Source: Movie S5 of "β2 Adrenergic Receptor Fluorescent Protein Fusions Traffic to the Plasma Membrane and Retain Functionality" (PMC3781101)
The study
The authors fuse seven different fluorescent proteins to the carboxyl terminus of the mouse β2 adrenergic receptor (β2AR), a G-protein coupled receptor, and test whether the fusions affect where the receptor goes in the cell and how it responds to ligand. They use OP 6 cells, a mouse olfactory placode line described as having long axon-like extensions and numerous filopodia.

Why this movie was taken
It is one of a set of live time-lapses, one for each fusion, with an additional no-ligand control using the GFP fusion. Here a single live OP 6 cell, transiently transfected, expresses β2AR fused to Venus (shown in yellow; the signal reports where the receptor fusion is). The cell is exposed to 10 µM isoprenaline, a β2AR agonist. Single panel, single-plane spinning disk confocal images, 60x oil lens, one every 5 min for 20 min (5 frames). The exact moment of isoprenaline addition relative to the first frame is not stated. No clock or scale bar is printed.

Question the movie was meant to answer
Does the distribution of the β2AR::Venus signal in the cell change during exposure to isoprenaline, and if so, how, when and where?

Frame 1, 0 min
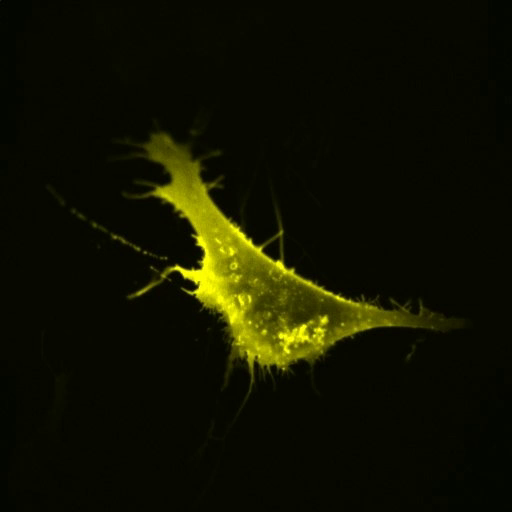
The OP 6 cell is displaying β2AR::Venus over most of its surface: the receptor outlines the cell body, both tapering extensions and even thin filopodia, as expected for a seven-pass membrane protein that has been made, folded and exported despite its carboxyl-terminal tag. The broad signal across the extensions probably comes from membrane lying flat in or near the focal plane, not from free receptor in the cytosol.

A second pool is already inside. A bright clump of vesicles sits beside the dimmer central region, which is probably the nucleus, and likely represents Golgi, recycling endosomes or lysosomes; without a second marker these cannot be separated. Small ring-shaped compartments toward the broader extension carry receptor in their limiting membrane, as large endosomes or macropinosomes would.

In other cells, isoprenaline binding makes β2AR activate Gs and raise cAMP; GRKs then phosphorylate its tail, β-arrestin binds, and clathrin-coated pits carry it into endosomes within minutes. The movie asks whether the tagged receptor still makes that move, from surface to internal puncta. Because the moment of addition is unknown, the internal pool could be constitutive traffic, overexpressed receptor in transit, or an early response. This frame is therefore a reference, not necessarily an unstimulated baseline.

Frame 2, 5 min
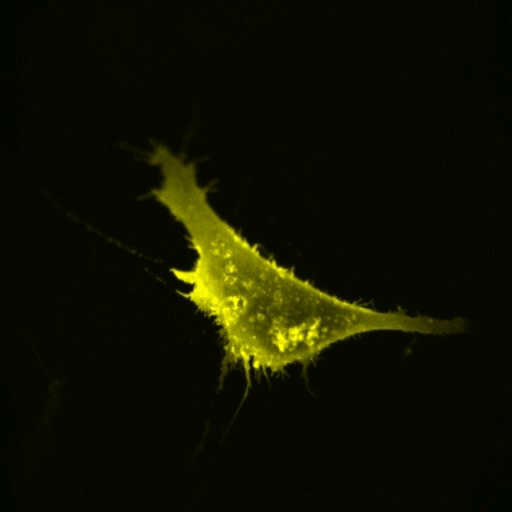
Β2AR::Venus is being rearranged among compartments the cell already had, but a net move from surface to vesicles is not yet evident. Between the cell body and the broader extension, the clean ring has given way to a cluster of bright spots, and in the larger compartment beside it the dark chambers show more clearly between bright walls. New carriers docking on an endosome, receptor sorting into subdomains of its membrane, or a small focal change would all look like this at five-minute spacing. Elsewhere the bright spots are no more abundant: outside the juxtanuclear clump they fill about 8% of the cell interior, as at the start, and the clump has become coarser without gaining signal. In HEK293 cells, the half-time for β2AR internalization under isoproterenol is about 12 min [PMC2569931], so uptake that has only just begun could still be hidden here.

The broader extension has dimmed by a fifth or more and its tip has drawn back slightly, while the cell body has lost under a tenth of its signal. Uniform bleaching would not do that; a focal shift is likely, since the beaded thread outside the cell has also faded, though local receptor removal could contribute. The long side process is now a stub and the forked filopodium on the opposite edge is gone from view; they have retracted or left the plane. The cell margin remains strongly labelled.

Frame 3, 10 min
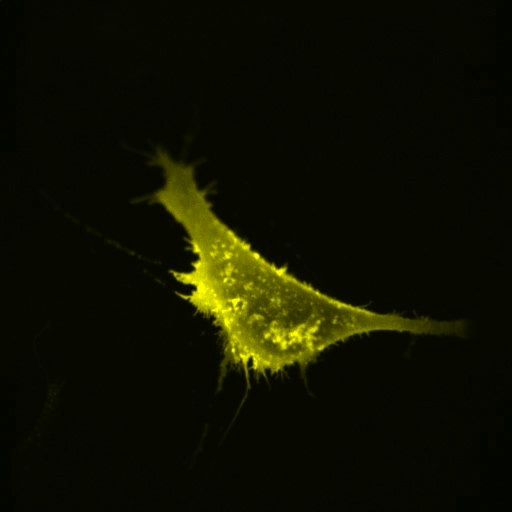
The cell is now showing more small β2AR::Venus puncta between the cell body and the broader extension, but the shift into vesicles is still slight. Several puncta cluster around dark centres, as if small carriers were docking on or fusing with larger endosomes, yet across the interior bright spots still fill only about 8% of the area outside the juxtanuclear clump. That is what the first steps of endocytosis could look like, with many small carriers each holding little receptor, although vesicles moving into this single plane would look similar. The juxtanuclear clump has loosened into a lumpy crescent beside the probable nucleus without gaining signal, so delivery of receptor to the cell centre is not evident.

The smooth signal between puncta and along the broader extension has fallen by only a few percent, and the brightest puncta have dimmed about as much. Mild bleaching could explain both, so this interval gives little evidence of membrane emptying into vesicles. The margin and its short spikes remain strongly labelled, with a few brighter patches along the long smooth edge that could be membrane folds or receptor clusters. Much receptor is therefore still at or near the surface, either not yet internalized or replenished by recycling.

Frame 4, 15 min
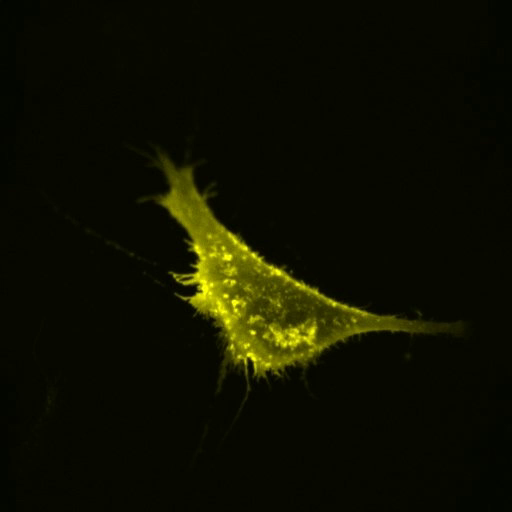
The cell now makes its first clear net shift of β2AR::Venus into internal compartments, and concentrates it in larger, brighter ones rather than just adding small puncta. Outside the juxtanuclear clump, bright spots fill about 12% of the interior, up from 8% at 10 min, while the smooth signal between them falls by nearly a tenth. Along the spiny edge and in the corner below it, round bright bodies stand out where smooth, strong membrane signal dominated at 10 min. Loss of surface signal beside new puncta fits local endocytosis followed by fusion of early endosomes. Sharper focus alone probably cannot account for so large a gain, though a change of plane could contribute. Several clusters with dark centres persist nearly in place, so these are probably stable sorting endosomes, not passing carriers.

The juxtanuclear crescent has tightened but not grown, so most of the visible change is peripheral; delivery toward the cell centre is not evident in this interval. The long smooth edge is still labelled nearly as strongly as before, so receptor removal is incomplete or is being offset by recycling.

The webbed spikes on the spiny edge have thinned into separate fibres and the broader extension has narrowed, suggesting that membrane between adhesions is retracting. Whether receptor signalling drives this is unknown.

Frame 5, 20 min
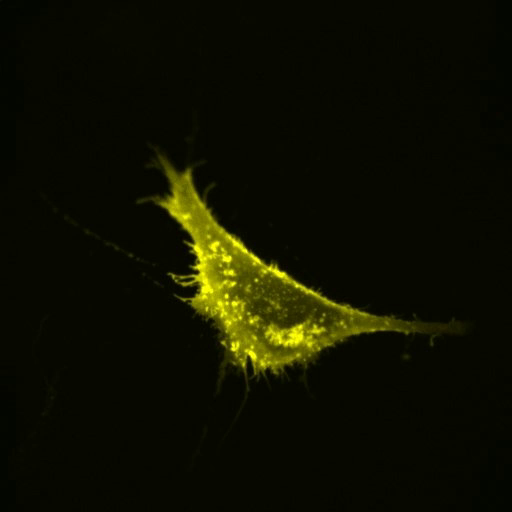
The cell is still loading β2AR::Venus into peripheral compartments, which now carry more of the visible signal than at any earlier time. Outside the juxtanuclear clump, bright spots fill about 16% of the interior, up from 12% at 15 min. The large compartment with dark chambers has been replaced by a group of separate round bodies in the same territory, as if it had broken up into, or been joined by, distinct endosomes. Fine puncta stand out across the dim nuclear region, probably in thin cytoplasm above or below the nucleus. A bright patch has also appeared in the broader extension, either a vesicle cluster or a membrane fold.

The juxtanuclear crescent looks brighter and more solid, with discrete vesicles strung from its end toward the narrow extension. It has only regained roughly its 0-min brightness, however, and the broader extension and the beaded thread outside the cell brightened too, so a small focal or illumination change probably explains much of this. Delivery of internalized receptor to perinuclear endosomes remains possible but is not shown.

The long smooth edge is strongly labelled beside the cell body and has faded only a little toward the narrow extension, so much receptor remains at the surface. Over 20 minutes the receptor has shifted partially into vesicles, as agonist-driven endocytosis predicts, but this cell alone cannot exclude constitutive traffic; the no-ligand control tests that.

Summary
Β2AR::Venus is a surface receptor that, in other cells, agonist binding drives through GRK phosphorylation and arrestin into clathrin-coated pits and then endosomes, which recycle or degrade it. At 0 min this OP 6 cell carries receptor over its body, extensions and filopodia, but also in a juxtanuclear vesicle clump and a few ring-shaped compartments. By 5 min a clean ring has become a cluster of bright spots, without a net gain in vesicles. At 10 min small puncta are more numerous between the cell body and the broader extension, but still hold little receptor. The clear shift comes between 10 and 20 min: bright spots outside the juxtanuclear clump fill about 8% of the interior through 10 min, 12% at 15 min and 16% at 20 min. Larger bright bodies line the spiny side as smooth signal there falls. Endocytosis followed by endosome fusion probably explains this sequence. The juxtanuclear crescent brightens at 20 min only back to about its starting level. The margin stays labelled throughout, so uptake is partial or offset by recycling. Meanwhile the broader extension narrows and several fine processes retract or leave the plane.

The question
Yes, the distribution changes, but the movie answers only partly. Receptor signal shifts from smooth membrane-like labelling to puncta. The bright-spot share is flat from 0 to 10 min, then rises at 15 and again at 20 min, mainly between the cell body and the broader extension and along the spiny edge; net juxtanuclear gain is not shown. Comparing 10 with 20 min shows it best. The long smooth edge largely keeps its label, so surface loss there is not demonstrated. The pace is compatible with HEK293 cells, where the internalization half-time is about 12 min [PMC2569931], but the unknown addition time prevents a direct comparison. In the companion no-ligand movie, a β2AR::GFP cell also holds a large internal pool, but its bright-spot share does not rise over 20 min. That makes agonist-driven internalization the likely cause here. One cell per condition, a different tag in the control, one plane and pre-existing vesicles keep it short of proof; a no-ligand Venus control would help.

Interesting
1. The clean ring at 0 min gives way to a spot cluster in roughly the same territory by 5 min, and a larger chambered compartment gives way to separate round bodies by 20 min. Large endosomes may be receiving small carriers, sorting receptor into subdomains or breaking up. Confidence is moderate that the pattern changed, low on mechanism. Test with Rab5, EEA1 and retromer markers, imaged every few seconds in z-stacks.

2. The spiny side loses about a tenth of its signal and gains large puncta between 10 and 15 min, while the opposite smooth edge changes less. Uptake may be locally favoured, or the smooth edge may be replenished by recycling or simply be thicker, folded membrane. Confidence is low to moderate. Test with clathrin or arrestin imaging and a pH-sensitive extracellular receptor tag.

3. The broader extension narrows, the side process shortens by 5 min, and the visible cell area falls by about 16% over 20 min, against about 6% in the single no-ligand cell. cAMP signalling could relax adhesions or actin, but spontaneous motility, light stress or a focal shift could contribute. Confidence is high for narrowing, low for cause. Compare vehicle, isoprenaline plus β2 antagonist, and forskolin while imaging actin and paxillin.

